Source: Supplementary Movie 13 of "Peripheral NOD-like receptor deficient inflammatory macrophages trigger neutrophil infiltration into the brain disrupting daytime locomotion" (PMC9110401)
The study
The authors use zebrafish larvae with mutations in immune genes, including the NOD-like receptor gene nlrc3l, to ask whether disturbed macrophages affect the brain and everyday swimming. A transgene, mpeg1:nlrc3l, expresses the normal gene in macrophages only.

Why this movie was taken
It is part of a set imaging neutrophils in and around the brain of mutants and their siblings, with and without the transgene. This living larva is 5 days old, is labelled nlrc3l+/+ (wild-type at the gene) and carries mpeg1:nlrc3l, so it is a control. Green is lyz:GFP, a neutrophil reporter; the grey background is probably transmitted light. Single panel showing the head. Time-lapse confocal imaging, one scan every 30 s for 15 min; the clock (minutes:seconds) runs from 00:00 to 15:00. Companion movies are maximum projections of 25 slices over 125 µm taken with a 20x objective; this one is probably the same, but its own description was not available. Scale bar 50 µm.

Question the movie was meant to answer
Where are the neutrophils in the head of this control larva, and what do they do over 15 minutes?

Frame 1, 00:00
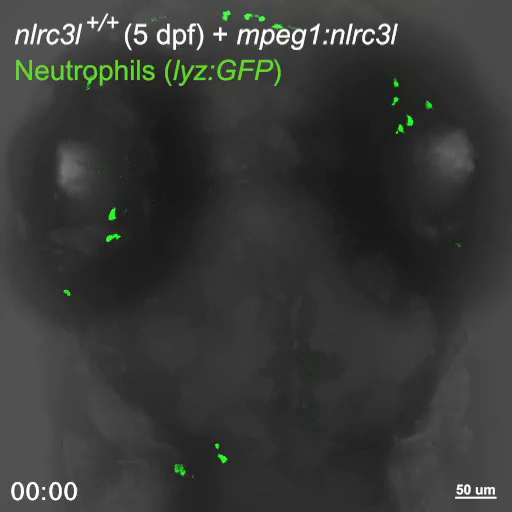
Neutrophils in a healthy larva act as a mobile reserve: they crawl through connective tissue and skin, circulate in blood, and gather where injury or microbes release attractants. At 5 days the brain parenchyma normally holds microglia, the resident macrophages, but few or no neutrophils. In other work, nlrc3l restrains the inflammasome and is needed for microglia to colonise the brain and persist there (PMC9174460). This larva has the normal gene plus an extra macrophage-expressed copy, so it tests whether the transgene alone alters neutrophil placement or behaviour.

At the start, some fifteen to twenty lyz:GFP-positive neutrophils lie scattered around the head's margins: several at the snout, a loose group of five beside one lens, two near the other eye with another behind them and an elongated one ahead of it, a faint one behind the first lens, and a few at the back of the head beside the hindbrain. The caption covers part of the snout, so that count is a minimum. The midbrain region between and behind the eyes is free of them, as expected without brain inflammation. The likely projection cannot separate cells in skin from those beneath it, and eye pigment could hide deeper ones.

Some cells are compact, while others are wedge-shaped or elongated, including the pair near one eye. Those shapes suggest crawling, but only later frames can show whether they move.

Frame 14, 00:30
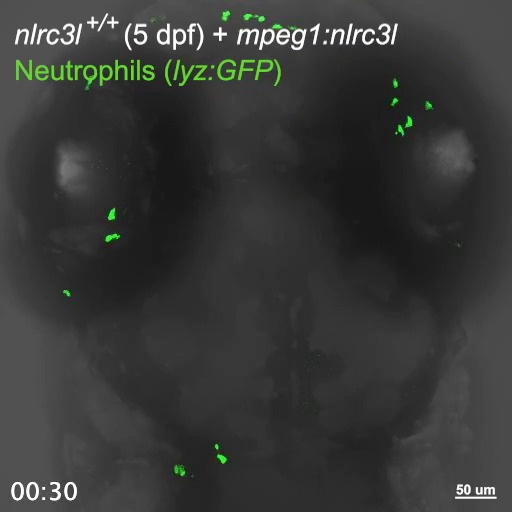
The neutrophils stay at their posts over this first 30 s step but remodel their outlines slightly. The two cells closest to the lens in the loose group of five change most: one narrows and draws out at the end nearer its neighbour, and the neighbour becomes more irregular, while their centres shift by only about 1–2 µm. This is probably actin-driven protrusion and contraction as the cells probe the tissue around them. Neutrophils migrating in other larval tissues often cover several micrometres in this time, so these are not moving fast, although a projection would miss movement in depth.

The pair beside the other eye, the cell behind it and those beside the hindbrain keep nearly the same positions. No neutrophil enters the midbrain, and nothing suggests a shared pull toward one site. One interval is too short to separate resident, surveying cells from slow crawlers that have paused.

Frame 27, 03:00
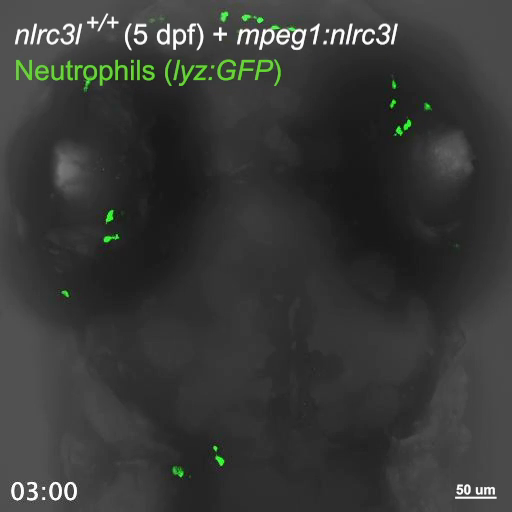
The neutrophils keep reshaping without travelling. Over two and a half minutes, every cell and the head itself shift together by about 2–3 µm, so this is the larva drifting, not migration. Relative to their neighbours, the cells barely advance, whereas neutrophils crawling at the several micrometres per minute common in other larval tissues would have covered 10 µm or more. That favours surveying in place over steady crawling, although a longer pause is still possible.

The clearest remodelling is in the pair beside one eye. The rear cell holds a broad shape until about 02:00, then gathers its body at one end and leaves a thin, knobbly arm pointing toward the midline, while its partner puts out a thin point at its rear corner. In the group by the other lens, the foremost cell extends a thin process toward the snout, and a formerly wedge-shaped cell becomes more lobed. Beside the hindbrain, a fine strand briefly joins the two spots nearest the midline at about 01:30, the first hint that they could be two ends of one cell. Actin protrusion and myosin contraction probably drive these changes; whether the arms are leading or retracting ends is unclear. The midbrain stays free of neutrophils.

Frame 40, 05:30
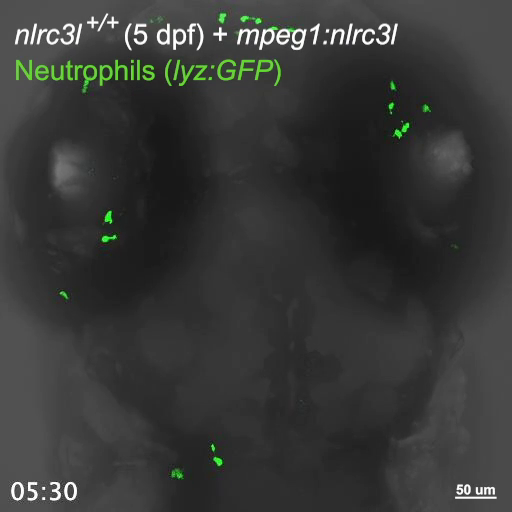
The neutrophils go on surveying in place: they extend and withdraw processes without moving their bodies on. The larva drifts another 2–3 µm, and once that is allowed for, no cell clearly travels more than about 2 µm in two and a half minutes.

The foremost cell in the five-cell group pulls back the thin process it had pointed toward the snout, so that arm did not lead to migration. The cell behind it grows a small rear tail by 05:30. Of the two nearest the lens, which now lie almost touching, the inner one pushes a thin arm toward the midline at about 04:30 and has drawn most of it in by 05:30, while its partner sends a point toward the snout. Protrusions facing different ways argue against a strong shared attractant.

Beside the other eye, the rear cell keeps its arm, which is blunter at about 03:30 and by 05:30 is a smooth neck ending in a knob. Its body has not followed, so the arm may be anchored or stalled. The midbrain remains free of neutrophils.

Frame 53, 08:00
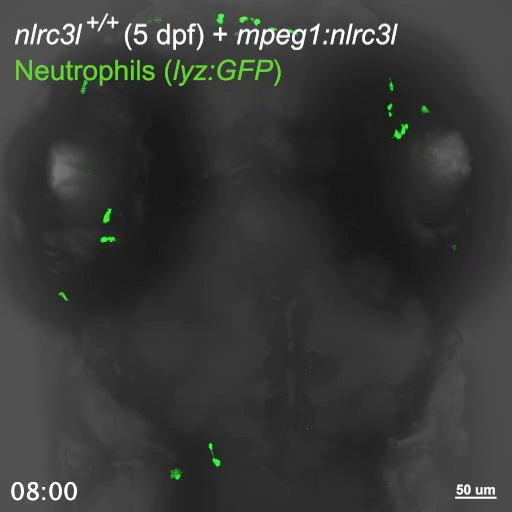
The neutrophils stay at their posts but redistribute their contents within their own length. Beside one eye, the rear cell's narrow arm fills out within about 90 s, turning the body, neck and knob into an almost even bar. Both ends stay put, so the arm was probably not a dead retraction tail: cytoplasm moved into it without the cell advancing. Its partner draws in its rear point and narrows from a wedge into a spindle toward the snout, but gains only about 2–3 µm.

At the back of the head, a bright bridge joins the two spots nearest the midline at 06:00–07:00, then thins to a fine strand as they part from about 17 to 21 µm. The forward spot's share of their combined signal rises from about 27% to 32% while the total stays level, which points to one stretched neutrophil moving cytoplasm forward, though two touching cells remain possible. The compact neutrophil beside it throws out short spiky processes at about 06:00 and has drawn them in by 07:30.

In the group by the other lens, the inner cell of the adjoining pair extends an arm of about 10 µm toward the midline by 07:00 and withdraws it by 08:00, and the pair now overlap in outline. The foremost cell again extends toward the snout, and the small tail behind it becomes a knob on a thin neck. The midbrain remains free of neutrophils.

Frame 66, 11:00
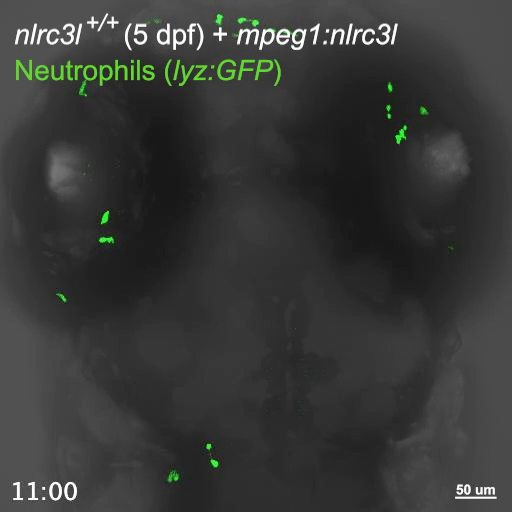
The neutrophils continue to survey in place; once about 2 µm of shared drift is allowed for, their bodies advance by only a few micrometres in three minutes. The adjoining pair beside the lens is most active: with the midline arm now gone, its outline lengthens away from the snout from about 10:00, then by 11:00 it becomes branched, with short arms in several directions. That looks like competing actin protrusions rather than one stable leading edge, although the overlap hides which cell makes which arm.

In the same group, the foremost cell again withdraws its process toward the snout, repeating the earlier extend-and-retract cycle. The knob behind its neighbour persists and sits slightly farther away. The elongated neutrophil ahead of the other eye begins to turn a small foot toward the midline from about 09:30.

Beside the hindbrain, the strand between the two bulbs thins until it is barely visible, yet they stay 20–22 µm apart, as if both ends are held. Cytoplasm seems to have stopped moving between them for now, since their shares of the signal hardly change. The neighbouring compact neutrophil becomes lobed with little net movement. No neutrophil enters the midbrain, and nothing suggests recruitment there.

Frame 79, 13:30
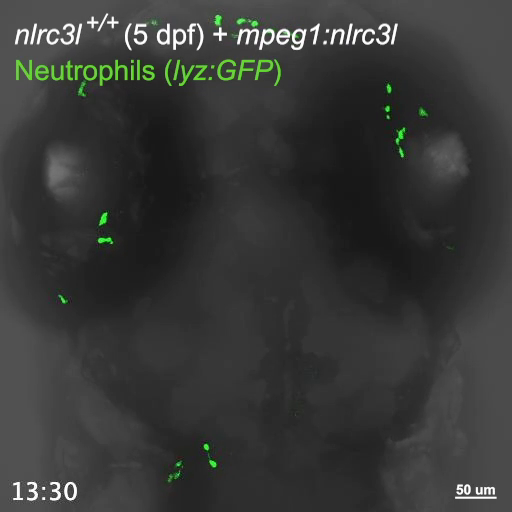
One neutrophil of the adjoining pair beside the lens now appears to switch from surveying to crawling. From about 11:30 a single arm grows away from the snout along the lens's inner side. By 13:00 material has gathered in its tip behind a narrow waist, and by 13:30 it is a spindle joined only thinly, if at all, to its partner. After drift, the front has advanced about 15 µm, roughly 6 µm/min. The competing arms seen at 11:00 have therefore given way to one dominant front, probably through local actin growth with contraction behind. The overlap still hides whether a whole cell has moved or just a long extension.

Beside the hindbrain, the lobed neutrophil sends a thin process forward and toward the midline from 11:30, and by 13:30 signal has gathered about 10 µm ahead while its rear stays put. The strand of the stretched neighbour refills at 11:30–12:30 and thins again, and afterwards the forward bulb holds about 40% of the signal, up from a third, while the rear bulb dims. A second pulse of cytoplasm through the strand makes one cell, loading its forward end, much likelier than two. With fronts pointing in different directions and the midbrain still empty, individual exploration remains likelier than recruitment.

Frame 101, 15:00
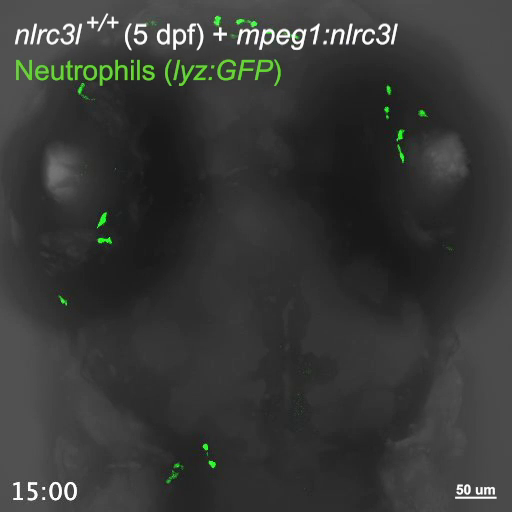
The neutrophil beside the lens completes its separation and behaves as a crawling cell. Its front almost stalls from 13:30 to 14:30, with the spindle held just beyond a small knob, then gains about 4–5 µm in the last 30 s. By 15:00 it is a cell about 24 µm long, with its bulk forward, a thin tail behind and a narrow gap from its partner. The pause followed by a surge as the knob disappears suggests that a rear held beside the partner let go, though a faint tether cannot be excluded. Two separate bodies now make migration of a whole cell likelier than a long extension. The partner loses its side arms and stays put, probably by actomyosin retraction.

Elsewhere, exploration continues. The neutrophil ahead of the other eye lengthens its foot into a fine curved process of about 10 µm, and the front cell of the nearby pair tapers rearward. The stretched cell's ends by the hindbrain remain held, although its strand is fainter.

Over 15 minutes, most neutrophils survey in place at the head's margins, with little travel. The faint midline speckle over dark pigment has no cell-like body, so no brain entry is evident.

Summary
Neutrophils are motile innate immune cells. They explore by pushing out actin-driven protrusions and usually travel only when one front wins and the rear follows. Here some fifteen to twenty lyz:GFP-positive neutrophils lie at the snout, around the eyes and beside the hindbrain, and most hold their positions for 15 minutes. Slow drift of the whole larva accounts for most of their apparent displacement. From 00:00 to 11:00 they extend and withdraw processes in differing directions, which argues against a strong shared attractant. By 08:00 one neutrophil beside an eye has filled its narrow arm without moving on. Beside the hindbrain, two bulbs share a strand that fills at 06:00–07:00 and 11:30–12:30, and signal shifts from the rear bulb to the forward one. Beside the other lens, one of two adjoining cells tries an arm toward the midline (07:00), then branched arms (11:00), then one front away from the snout that advances about 15 µm by 13:30. It stalls for a minute and is separate by 15:00. Near the hindbrain, a compact neutrophil elongates late. The midbrain stays free of visible neutrophils.

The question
In this control head, neutrophils occupy the margins: the snout, the eye regions and one side of the hindbrain. Most survey in place, one near a lens crawls late, and no visible neutrophil enters the midbrain or passes through it in blood. The 00:00, 08:00 and 15:00 frames show the stable distribution; 11:00 and 15:00 bracket the crawling. The study's companion movies give this meaning. A heterozygous sibling without the transgene has the same empty midbrain and equally quiet neutrophils, so the transgene is not needed for either feature. An nlrc3l mutant has neutrophils in the midbrain in every scan, and its cells move several times faster (about 2.7 against 0.7 µm/min, median). A mutant carrying the transgene has an almost empty midbrain, but its neutrophils still move fast. The movie answers the question partly: a probable projection cannot assign cells to skin, eye or brain-adjacent tissue, eye pigment may hide deeper cells, and each comparison is one larva.

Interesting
First, a neutrophil leaves its neighbour after a branched stage and a pause. Contact may have set its direction, or polarity may have arisen spontaneously. I am fairly sure it crawled, but unsure why. Imaging actin and PI3K reporters with separately coloured neutrophils would show which cell made each arm, and many such encounters could be compared with departures of isolated cells.

Second, two bulbs beside the hindbrain, joined by a strand glimpsed at 01:30, part from about 16 to 21–23 µm. The forward bulb's share of the signal rises from about a quarter to two fifths while the total stays roughly level, in steps that coincide with the strand filling. One neutrophil pumping cytoplasm through a narrow passage, without yet freeing its rear, fits best. A membrane and nuclear label in three dimensions, with vessels marked, would show whether the nucleus follows.

Third, neutrophils repeatedly remodel while barely travelling. This could be normal surveillance or local retention. Mounting or anaesthesia alone is a weaker explanation, because mutant neutrophils imaged in the same series crawl readily, provided they were handled alike. The transgenic mutant's empty brain but mobile neutrophils hints that brain entry and motility are controlled separately. Longer imaging of several siblings per genotype, with macrophages labelled, and Cxcr4 inhibition could separate these.

